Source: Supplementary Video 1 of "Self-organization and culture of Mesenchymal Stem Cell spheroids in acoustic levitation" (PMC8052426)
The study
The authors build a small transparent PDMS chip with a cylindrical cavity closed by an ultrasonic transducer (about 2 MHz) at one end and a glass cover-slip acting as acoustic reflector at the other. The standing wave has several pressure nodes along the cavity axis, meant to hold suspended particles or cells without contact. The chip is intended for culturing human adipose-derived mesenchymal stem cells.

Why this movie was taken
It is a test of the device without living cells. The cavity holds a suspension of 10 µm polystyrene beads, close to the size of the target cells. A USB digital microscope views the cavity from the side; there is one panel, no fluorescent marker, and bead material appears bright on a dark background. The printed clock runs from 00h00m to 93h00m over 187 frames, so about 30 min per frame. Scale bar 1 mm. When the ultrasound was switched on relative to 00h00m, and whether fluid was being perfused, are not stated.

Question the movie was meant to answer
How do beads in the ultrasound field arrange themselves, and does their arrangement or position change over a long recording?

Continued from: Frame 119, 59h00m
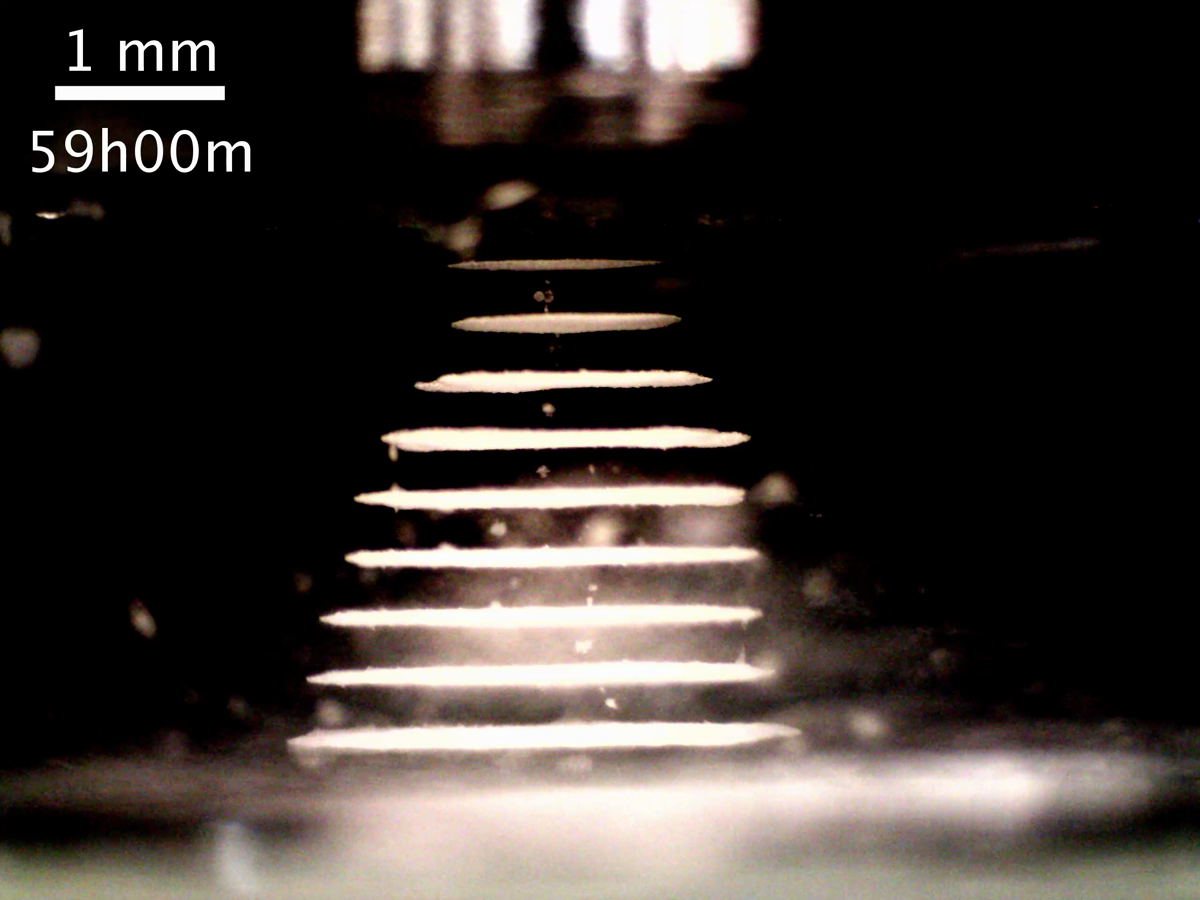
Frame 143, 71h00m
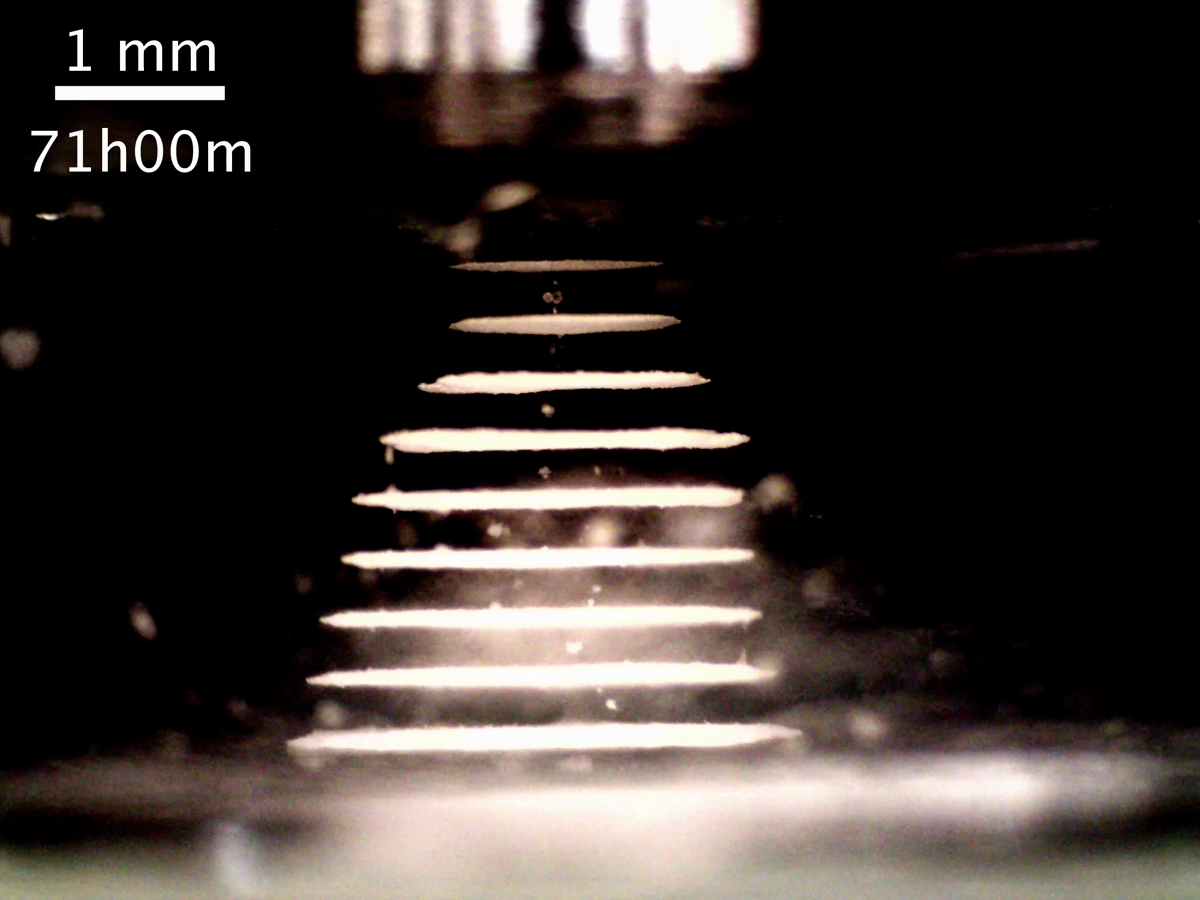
The standing wave still holds all nine bead layers at their nodes after nearly three days, with no change in spacing and no obvious bead loss from the layers. The sixth layer from the top slowly slides as a packed raft: both rims move roughly 25 µm the same way while its width hardly changes. The fifth layer creeps about 10 µm the same way, and the fourth layer's hook also shifts but still faces the point below it. The jammed state I described at 59h therefore means tight packing, not a fixed lateral position. The third layer differs, narrowing by about 35 µm as both rims draw in, probably through slight repacking or turning.

The speck between the seventh and eighth layers starts its next swing, moving about 50 µm in the same direction as the sixth layer by 70h, while those between the top two drift about 50 µm the opposite way. Fixed chip marks stay put, so this is not camera motion. The opposed movement again fits weak circulation or shifting sideways traps, while axial trapping remains strong.

Grainy loose clumps show up briefly beside the lowest layers at about 64, 67 and 70h, each in a different place, so some unbound material still drifts through the cavity.

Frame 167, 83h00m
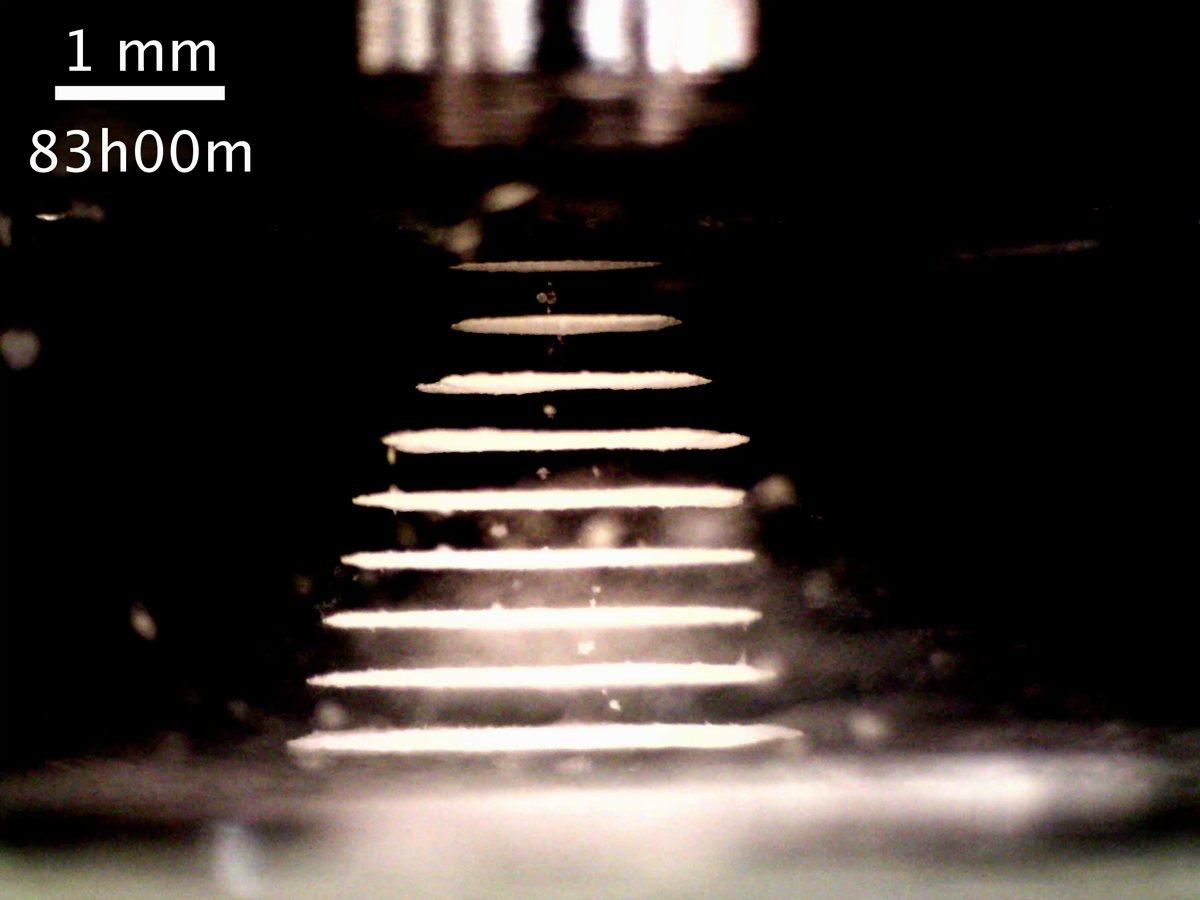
The standing wave still holds all nine bead layers at their nodes, and one of them now catches loose material. At 73h a grainy strand appears, attached to one rim of the seventh layer and reaching up toward the sixth; half an hour to an hour earlier it was absent. It changes shape several times, notably around 79–80h, but stays attached. Drifting bead clumps or fibrous debris probably docked there, since similar grainy clumps passed nearby before. The rim evidently holds material that spans part of the gap between nodes.

The sideways slide of the sixth layer has stopped: its rims stay within about 10 µm over these 12 hours. The other clearly visible rims change by no more than about 20 µm. The fourth layer's hook still faces the point on the fifth across a gap of about 0.16 mm, a pairing that has lasted about two days without contact. Stable spacing and outlines argue against a large drift in resonance or substantial bead loss.

The specks between layers reverse. The one between the seventh and eighth layers moves about 75 µm back against its previous direction, while those between the top two return by about 35 µm the opposite way. This continues the swinging seen earlier, and it runs on although the sixth layer has stopped. The packed layers probably resist such small forces more effectively.

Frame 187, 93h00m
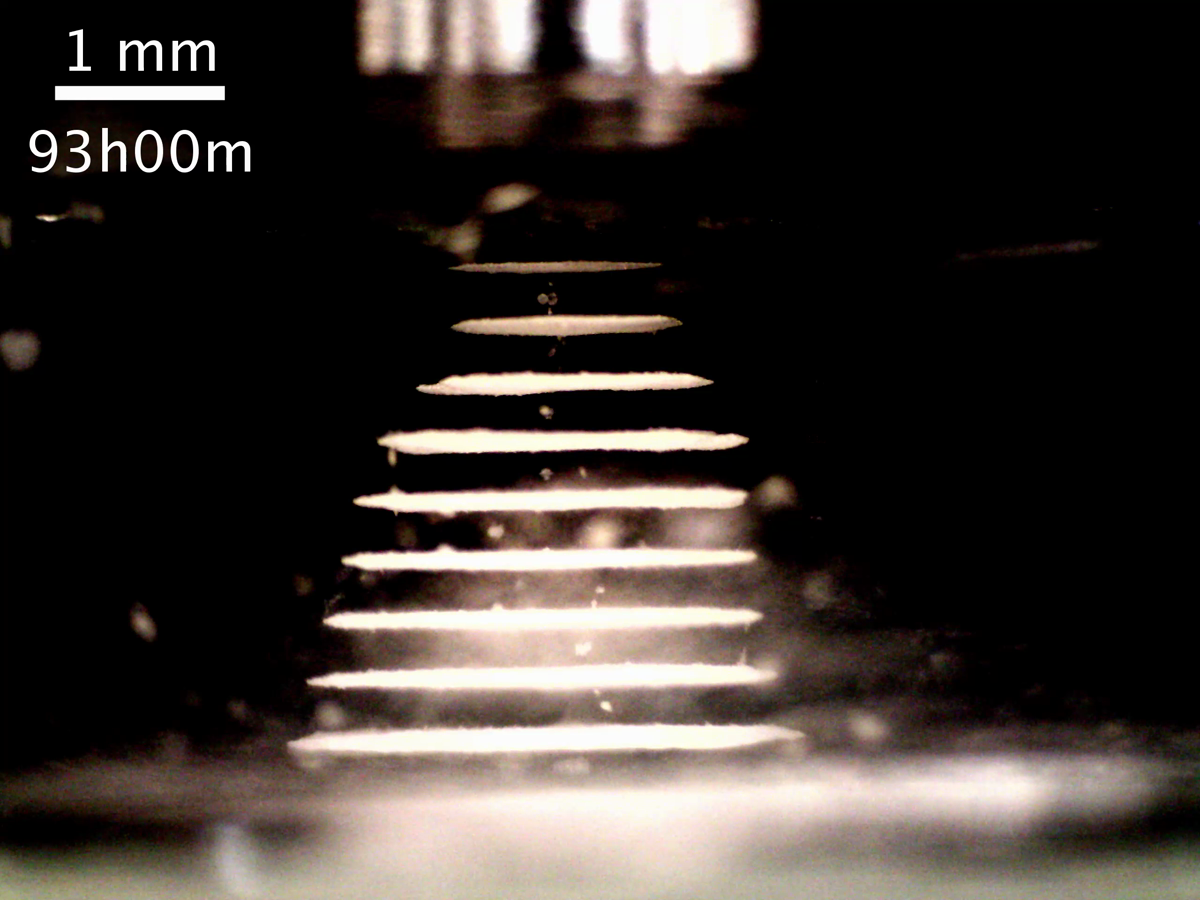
The standing wave still holds all nine bead layers at their nodes in the last frame, with layer spacing unchanged over 93 hours. The fourth layer is the only one with a rim that clearly creeps. It extends by about 20–25 µm, two bead diameters, mostly after 88h, on the side bearing the hook, while the opposite rim stays put. A few rim beads probably slide or come into profile locally, since a sliding sheet would carry both rims along. The grainy strand stays attached to the seventh layer's rim, and another fragment appears beside the fourth layer at 91h for a single frame.

The specks keep shifting sideways but no longer swing clearly. The one between the seventh and eighth layers has nearly stopped, one between the eighth and ninth moves by roughly 45 µm, mostly after 89h, and one between the sixth and seventh moves about 25 µm the opposite way. Whether slow circulation or shifting traps drives them remains open.

The beads therefore show durable axial trapping and slow sideways repacking. No layer is visibly lost, although loose material has come and gone at the rims. Living cells may behave differently: they generally respond less strongly to sound than polystyrene, and they can adhere, contract and divide, none of which this test measures.

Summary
There are no living cells here: 10 µm polystyrene beads stand in for them. Sound reflected from the glass forms a standing wave whose axial force holds the beads at pressure nodes against gravity, while weaker lateral forces gather them into sheets. At 00h00m the beads already form nine sheets about 0.35 mm apart, wider toward the bottom. By 00h30m most loose beads beside the sheets have disappeared, probably drawn inward. Outlines then stay almost fixed until about 15h. Between roughly 15 and 44h rims narrow, extend and roughen; the fourth sheet from the top extends about 90 µm on one side, mostly by 29–31h, and grows a hook from about 30h30m. Loose material briefly reaches several rims at 23–43h, and at 73h a grainy strand attaches to the seventh sheet and stays. Most outlines otherwise settle, apart from small shifts such as the sixth sheet's roughly 25 µm slide at 59–71h. Specks between sheets swing slowly sideways, the clearest with turning points about 15–19 hours apart until about 70h. At 93h all nine sheets remain at their nodes. Axial trapping therefore stays stable while slow lateral repacking continues.

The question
The beads arrange themselves as nine parallel sheets at successive pressure nodes (00h00m). Their axial positions do not measurably change over 93 hours: spacing matches in the first and last frames, and the apparent descent of less than 0.1 mm is shared by chip marks. Their lateral arrangement changes modestly, as the 11h, 35h and 93h frames show; the second sheet ends about 0.1 mm narrower, while the third and fourth end slightly wider. The movie answers clearly for layer position and only partly for arrangement. The edge-on view hides in-plane turning and small bead gains or losses, initial assembly is not shown, and no sound-off control proves what holds the beads.

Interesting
First, the bead sheets stay sheets. In Supplementary Videos 2 and 3 of the same paper, probably of living cells, similar levitated sheets round up into compact bodies; in Video 2 middle sheets shrink from about 1.05 to 0.5 mm within about three hours. If those are cells, the sound field alone does not explain the rounding, and cell contraction and adhesion are likely causes. The difference in shape is clear; the cause is a guess. Blocking contractility, or levitating fixed cells in the same chip, would test it.

Second, facing projections persist between the seventh and eighth sheets from about 18h, and between the fourth and fifth from about 30h. The fourth and fifth do not touch: about 0.15 mm still separates them at the end. Local fields may stack beads off the nodes; in cells, such projections could seed bridges between sheets. Their persistence is clear, their cause is not. Close-up views from several angles and field mapping would help.

Third, specks sit midway between sheets, near the expected antinodes, and neighbouring ones often swing in opposite directions. PDMS particles gather at antinodes [PMC3706277], whereas gas bubbles as large as the biggest specks, about 60 µm, should go to nodes at this frequency [PMC6187510], so silicone debris is the better guess. The swings could report slow circulation between the sheets, which would also carry nutrients and waste. Their position and motion are clear, their identity and driver unknown. Bead-free controls, spectroscopy of recovered specks, tracer particles and a temperature log would help.

